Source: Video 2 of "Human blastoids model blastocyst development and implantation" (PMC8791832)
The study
The authors aggregate naive human pluripotent stem cells in non-adherent hydrogel microwells, aiming to build a culture model of the early human embryo, and test how signalling pathways and endometrial cells affect the structures.

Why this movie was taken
It gives an overview of one whole microwell array during culture. Single grey-level, transmitted-light view with no fluorescent marker; each round compartment is a microwell 200 µm in diameter, imprinted in a well of a 96-well plate. In the standard protocol, aggregates receive PALLY medium (PD0325901, ERK inhibitor; A83-01, TGF-β receptor inhibitor; LPA, Hippo inhibitor; LIF; Y-27632, ROCK inhibitor) for 48 h, then LPA and Y-27632 only, to 96 h. The cell line, exact time window and frame interval of this movie are not stated; no clock or scale bar is visible in the frames checked. The blank white corner areas are not explained.

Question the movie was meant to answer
How do the cells in each microwell change in shape, size and appearance over time, and how similar is this across the array?

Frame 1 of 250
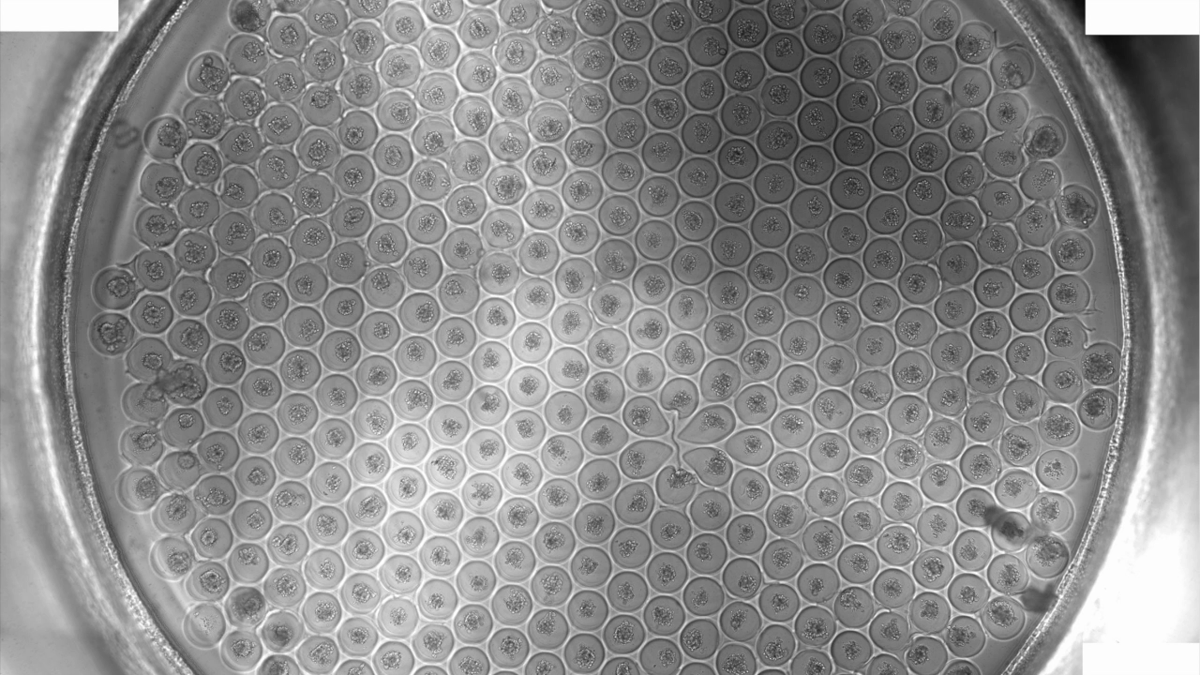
Naive human pluripotent stem cells, which resemble the early epiblast, have settled into non-adherent hydrogel microwells. With no surface to grip, they can hold on only to one another, normally through E-cadherin junctions and actomyosin tension that compact a loose heap into a smooth ball. In other work, naive cells also keep the capacity to make trophectoderm. Blocking ERK and TGF-β signalling while LPA restrains Hippo should favour that fate in outer cells, by letting YAP stay nuclear where cells polarise. Such an epithelium could then seal and pump ions and water inward to open a cavity, as in a blastocyst. The ROCK inhibitor helps dissociated cells survive, although it also relaxes the contractility that drives compaction. Each microwell is thus a parallel test of how far self-organisation goes and how reproducibly.

At this point the cells are at an early aggregation stage. Nearly every microwell holds one granular cluster about half its width, roughly 100 µm, with ragged margins and small refractile bodies, probably single rounded cells and some debris. No cluster shows a smooth outer epithelium or a clear cavity. Clusters already differ somewhat in size and looseness, probably reflecting uneven seeding, and a few microwells are deformed or hold extra material. Without markers, cell fate cannot be read here.

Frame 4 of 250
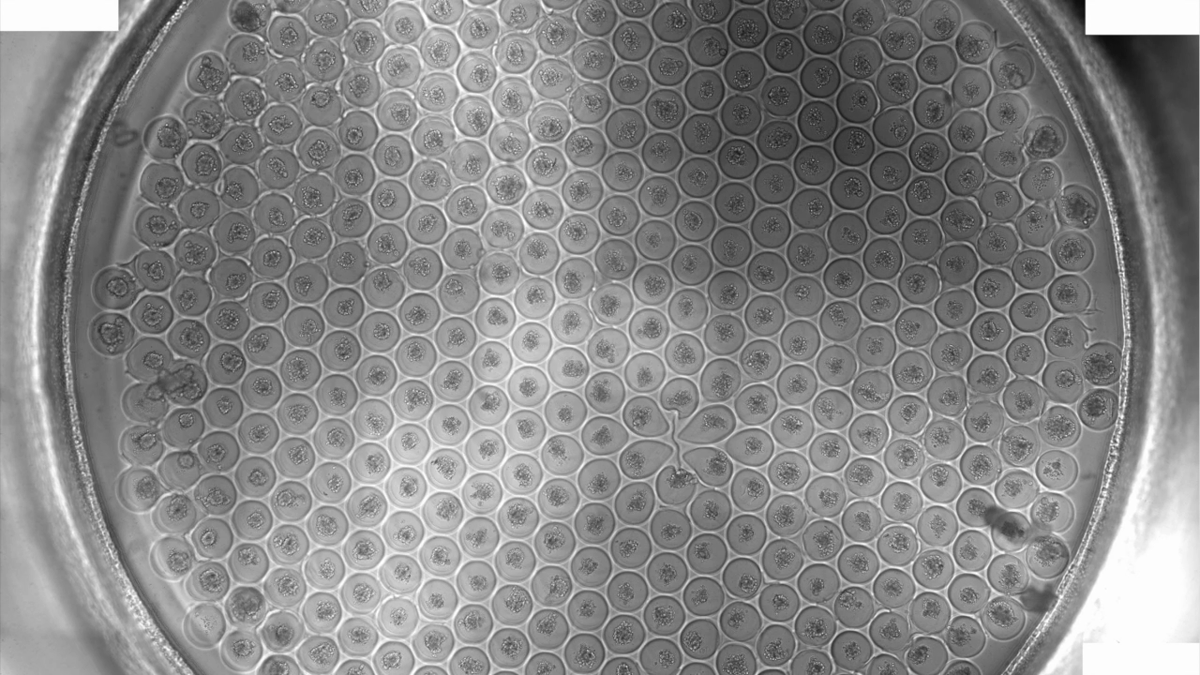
The aggregates are still loose, and no cluster has yet pulled together into a smooth ball. In the close-up, individual clusters alter their outlines without clearly growing or shrinking: one two-lobed aggregate has drawn its lobes closer together, while others keep or gain ragged projections of rounded cells. With changes in both directions, this looks like local reshuffling rather than array-wide compaction. Single cells cannot be followed through the grainy clusters here, so exchange of neighbours is an inference from the changing outlines.

Probably the cells are making and breaking E-cadherin contacts as they push against one another, and lasting contacts have yet to spread around the whole cluster. If ROCK inhibitor is present, as in the standard protocol, low actomyosin tension could slow the rounding. Passive settling or drifting of loosely attached or dying cells could also explain part of the movement. Each cluster stays within its own microwell, so the array still provides separate aggregates, and no cavity or outer epithelium is visible.

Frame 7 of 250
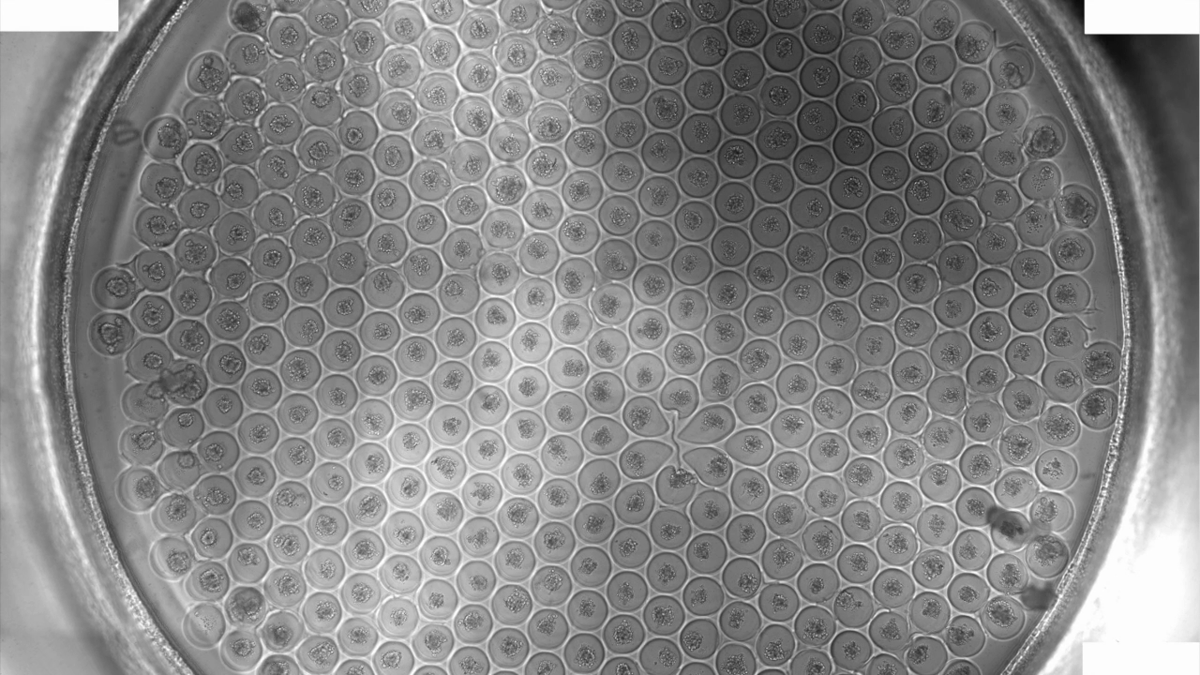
The aggregates remain in the loose assembly phase, with no clear net growth or array-wide compaction. Individual outlines still shift slightly, but the clusters stay grainy and ragged, and cells at their margins remain individually distinct. Cells are probably still testing and remodelling contacts. Adhesion and cortical tension have not yet flattened those contacts enough to hide the boundaries between cells, as happens when embryos compact. Slow settling could produce some of the same small changes.

The differences between microwells also persist. Several at the array's edge hold larger, denser aggregates, while a nearby one keeps a sparse, gappy group. This stability suggests that the differences come mainly from how many cells landed in each microwell, rather than from different rates of proliferation over this interval. Starting cell number could later affect how readily an aggregate forms an inside and an outside, but no such organisation or cavity is visible yet.

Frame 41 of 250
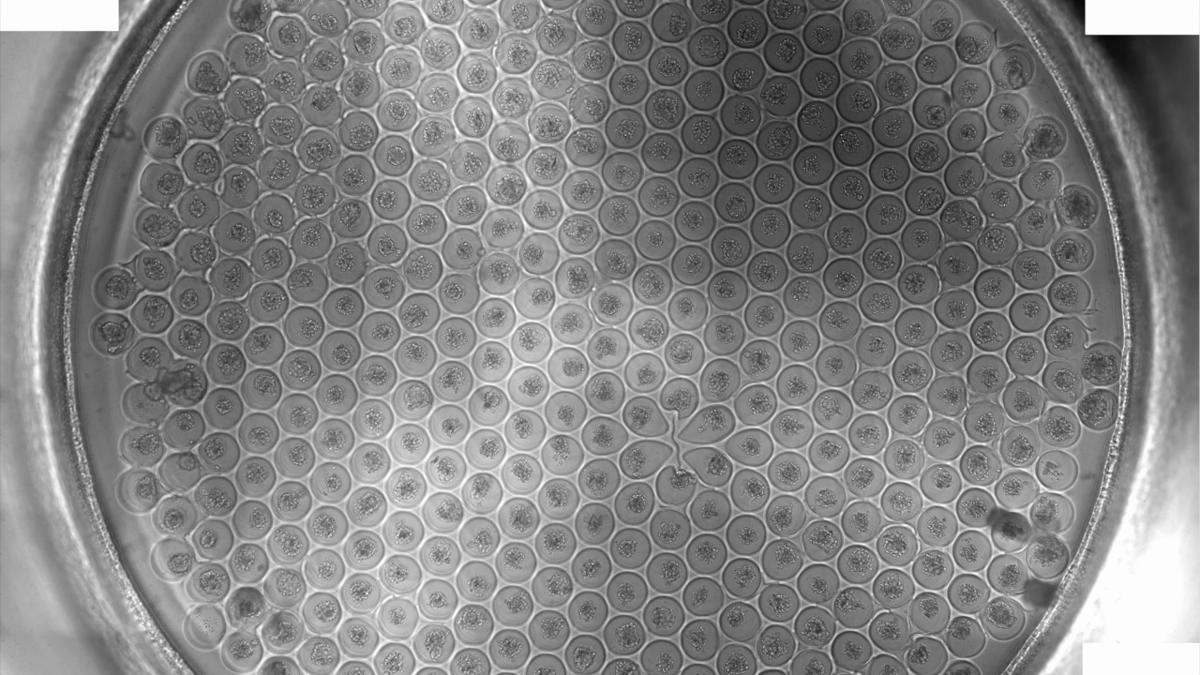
Many aggregates are now enlarging modestly, and a few have moved ahead of the rest. Across the array the median width rises from about 120 to 130 µm, while outlines stay on average as irregular as before, so growth is outpacing any smoothing of the surface. Most clusters remain dense and grainy, with refractile bodies at their margins. Proliferation probably contributes; compaction alone would shrink an aggregate, so its larger outline needs added cells, fluid, loosening or flattening.

One aggregate swelled progressively into a pale, nearly round structure, clearly larger than its neighbours by the end, and another near the dense cluster is following. Paling along with expansion suggests that fluid is beginning to collect inside. Probably some outer cells have sealed their junctions and are pumping ions inward, with water following, as trophectoderm does in embryos. Loosening or spreading of cells could look similar, and no sharply bounded cavity is resolved yet. The onset is thus asynchronous: most microwells still hold solid-looking aggregates.

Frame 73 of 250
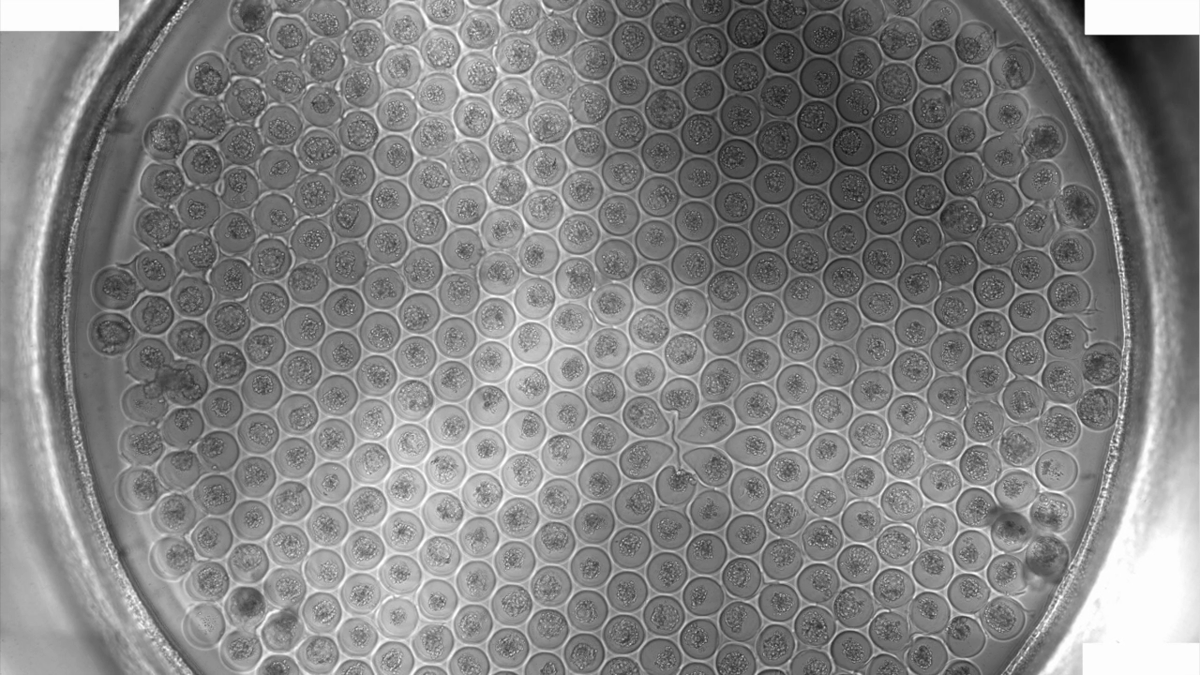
The enlargement that began in a few aggregates is now spreading across the array. In the close-up, many clusters gradually widen into rounder, paler, grainy discs that fill more of their microwells, while others stay small, dark and irregular. The slow, gradual change fits continued proliferation, and probably some fluid gathering between cells. Refractile grains persist across the broadened aggregates, however, and none shows a clear lumen enclosed by a thin epithelium, so looser packing remains as plausible as early cavitation. The earlier suggestion of fluid collection is therefore still unproven.

Aggregates are diverging in their progress, perhaps because cell number and the timing of junction sealing differ between them. The crowded edge microwells, which began with more material, diverge too: at least two of their dense aggregates broaden until they occupy most of the microwell, whereas others keep nearly the same outline. A large starting mass therefore does not by itself prevent expansion. Near them, a dark, out-of-focus mass by the well wall shifts onto a neighbouring microwell partway through, probably by drifting or settling rather than by growth.

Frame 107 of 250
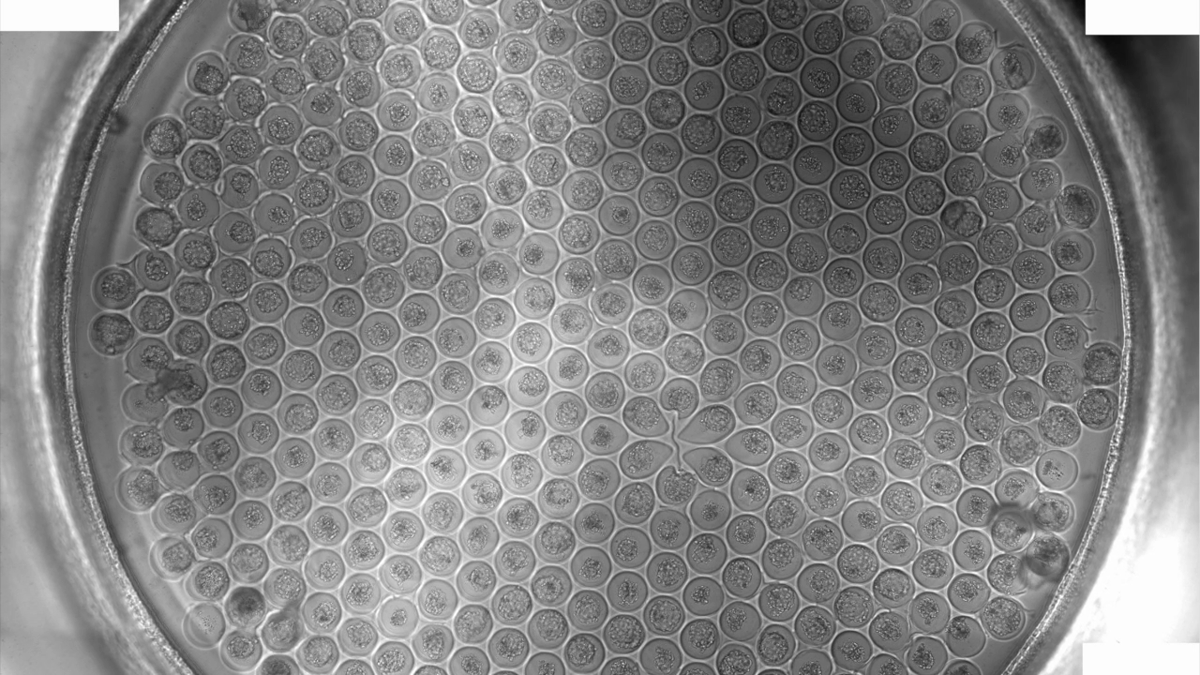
The expansion keeps spreading from aggregate to aggregate, and the first sudden losses of volume now interrupt it. Median width rises from about 140 to 155 µm, and the largest aggregates nearly fill their microwells, while small, dark, irregular clusters persist beside them. Widening is gradual, so steady proliferation probably contributes.

A few broad, pale aggregates instead snap into compact, grainy clusters within a few frames, one shrinking from about 170 to 130 µm and leaving clear space around it. One that contracted early then slowly widens again. Cells cannot be lost and replaced so neatly, so these aggregates probably held fluid behind a sealed outer layer that leaked and then resealed. I still cannot resolve a lumen bounded by a thin epithelium, and contraction of a loosely packed mass is not fully excluded.

Near the rim, one sparsely filled microwell keeps only a small, scattered group that does not expand, consistent with a minimum cell number for growth and organisation. The nearby dark mass shifts early, partly uncovering a round aggregate, so that apparent change is not growth.

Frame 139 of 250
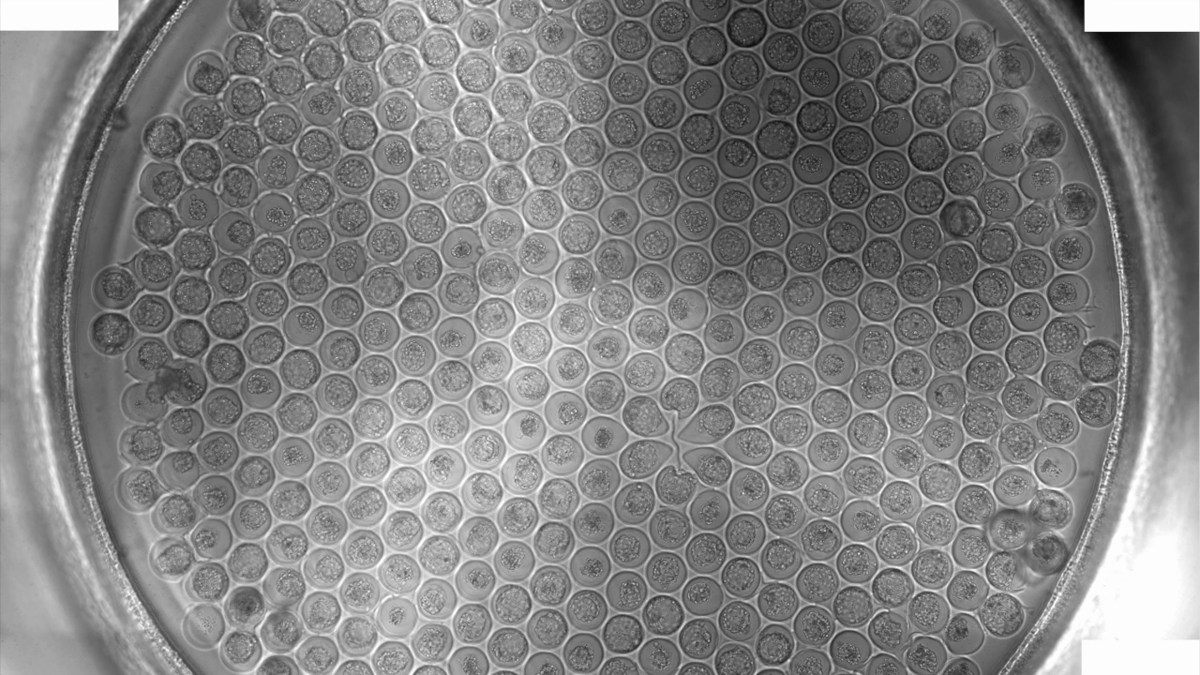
Many aggregates now cycle between slow filling and sudden collapse, even as broad, round structures become the common form. About half span at least 170 of the 200 µm available, and several have a smoother, more continuous margin. This suggests that outer cells are joining into a coherent surface layer, although the nearby microwell wall could exaggerate the edge.

At least ten expanded aggregates contract by 25 µm or more within one or two recorded steps, becoming compact, grainy clusters surrounded by clear space, and several widen again over the following frames. Growth and cell death are too slow and too hard to reverse to explain this, so retained fluid is now the better reading: probably a sealed epithelium pumps itself full, leaks, crumples and reseals. Human blastocysts also collapse while expanding and usually re-expand; why is unsettled, with failing sodium pumps or cell junctions proposed (PMC10546075).

Proliferation could still supply part of the several-fold rise in volume. Grains overlie the centres, and I cannot resolve an inner cell cluster. The sparse group near the rim still fails to grow, so success remains uneven.

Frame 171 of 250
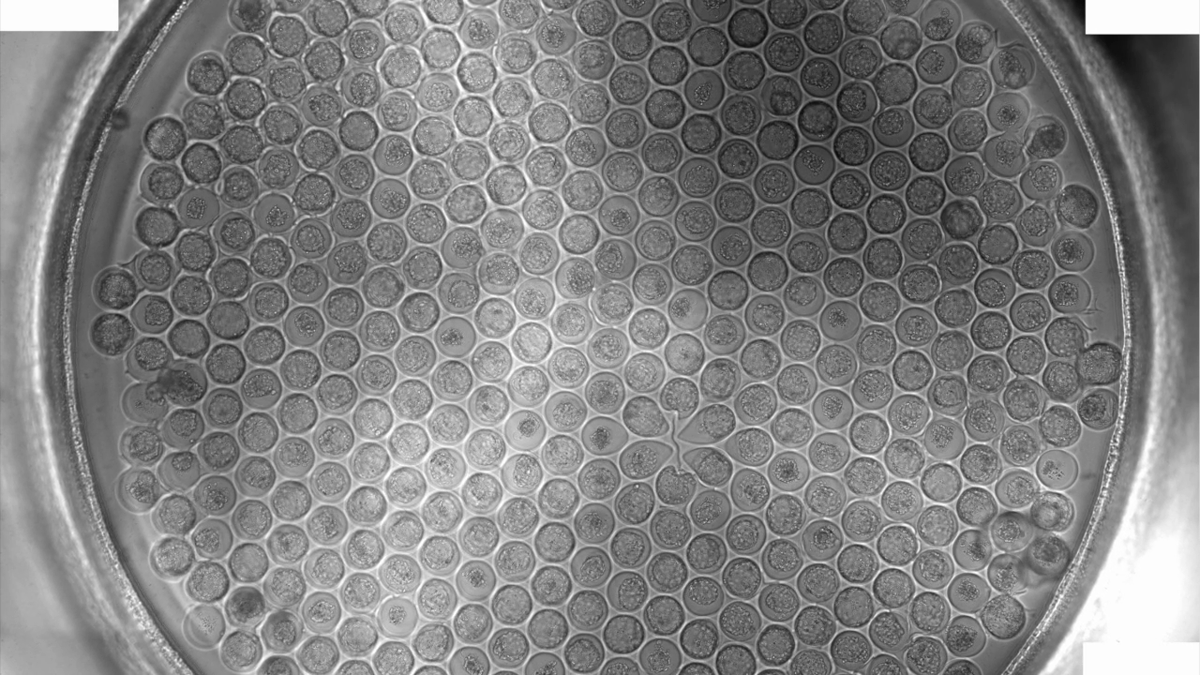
Most aggregates now resemble round, probably fluid-filled vesicles rather than grainy heaps. Laggards continue to widen, and about seven in ten span at least 170 µm. Their interiors look paler and more even, and several show a continuous darker rim. A sealed outer epithelium probably pumps sodium inward, drawing water after it, and the pressure stretches the cells thin while small lumens merge.

Collapse and refilling give the strongest evidence for this. About ten more vesicles contract abruptly; one drops from about 185 to 135 µm in a single recorded step, more than half its volume if roughly spherical, then widens again. Others shrink to grainy clusters that are still compact at the end. Loss this fast fits fluid escape, and the return fits resealing and renewed pumping rather than death. The leak itself is not visible; junction failure or tearing around dividing cells would both do.

At the array's edge, one crowded aggregate enlarges and begins to press past its microwell outline. Other small, dark clusters stay compact throughout, and the sparse group near the rim still does not grow. I cannot identify an inner cell cluster.

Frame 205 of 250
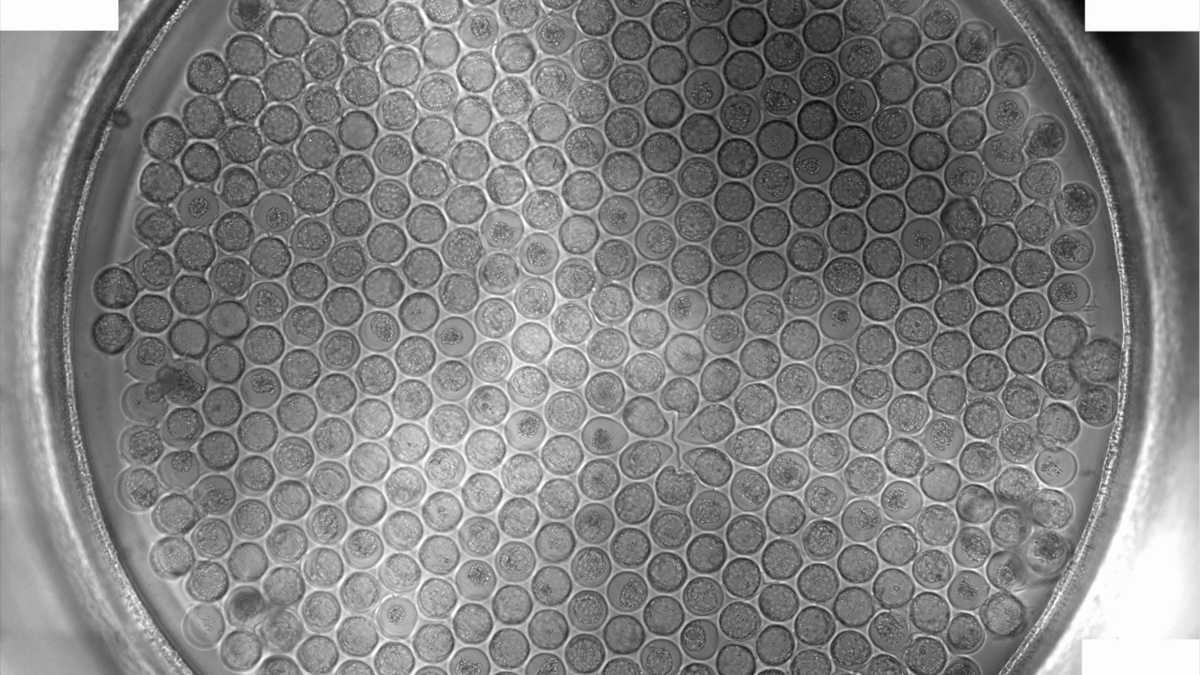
The array is settling into a population dominated by expanded, probably fluid-filled vesicles, but individual ones still collapse and refill. Aggregates already at their microwell walls change mainly in texture: their centres become more even while a continuous darker rim persists. Inward fluid transport by a sealed epithelium, with small lumens merging, would explain this; falling away of attached dead cells could also clear the centres.

About fifteen broad vesicles shrink by 25 µm or more within a step or two, while several that had collapsed earlier regain their width over about 20 to 40 frames. One fails: it keeps shrinking into a small grainy cluster, so leakage can also end in lasting loss. The edge aggregate beyond its microwell's outline bulges further, and its neighbour contracts, opening a clear gap inside its own microwell.

In the deformed microwells, expanded aggregates take on the oval or pointed outline of their container, as a soft, pressurised epithelium would. The walls limit width, so diameter underestimates further growth. At least one vesicle now shows a clear interior with a compact dark mass to one side, a candidate inner cell cluster, though attached dead cells could look the same. Blurred masses near the rim drift; the sparse rim group still lags.

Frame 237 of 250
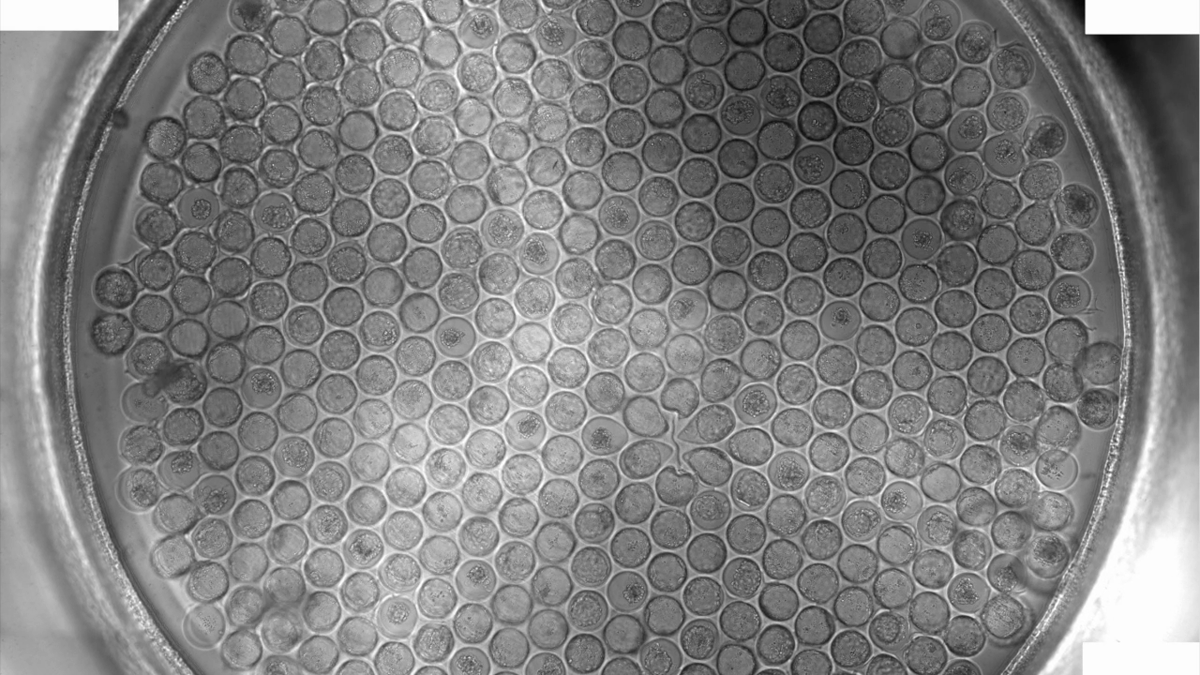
The array is approaching a plateau in which most aggregates stay expanded against their microwell walls while a few lose or regain volume. Many centres continue to lose grain while their rims stay continuous, as expected if a sealed epithelium keeps its cavity inflated, although shedding of attached cells could also clear them. A few laggards still widen slowly.

A few broad discs become smaller, grainier clusters with space around them; one in the close-up held its width until late, then contracted quickly. Stretched junctions probably leak, the epithelium crumples, and cells crowd together. Several compact clusters meanwhile refill, including the neighbour of the bulging edge aggregate, which fills its microwell again. One collapsed aggregate stays small, so a compact form now may mean failed growth, fluid just lost, or a failed refill.

The bulging edge aggregate keeps its size and turns paler and more even. Close by, another vesicle swells out of its microwell and overlaps the sparse group next door, which itself still does not grow. Near the opposite rim, a dark mass thins and drifts over neighbouring microwells, uncovering a round vesicle: movement, not growth. The off-centre mass in one clear vesicle persists, but its identity is unknown.

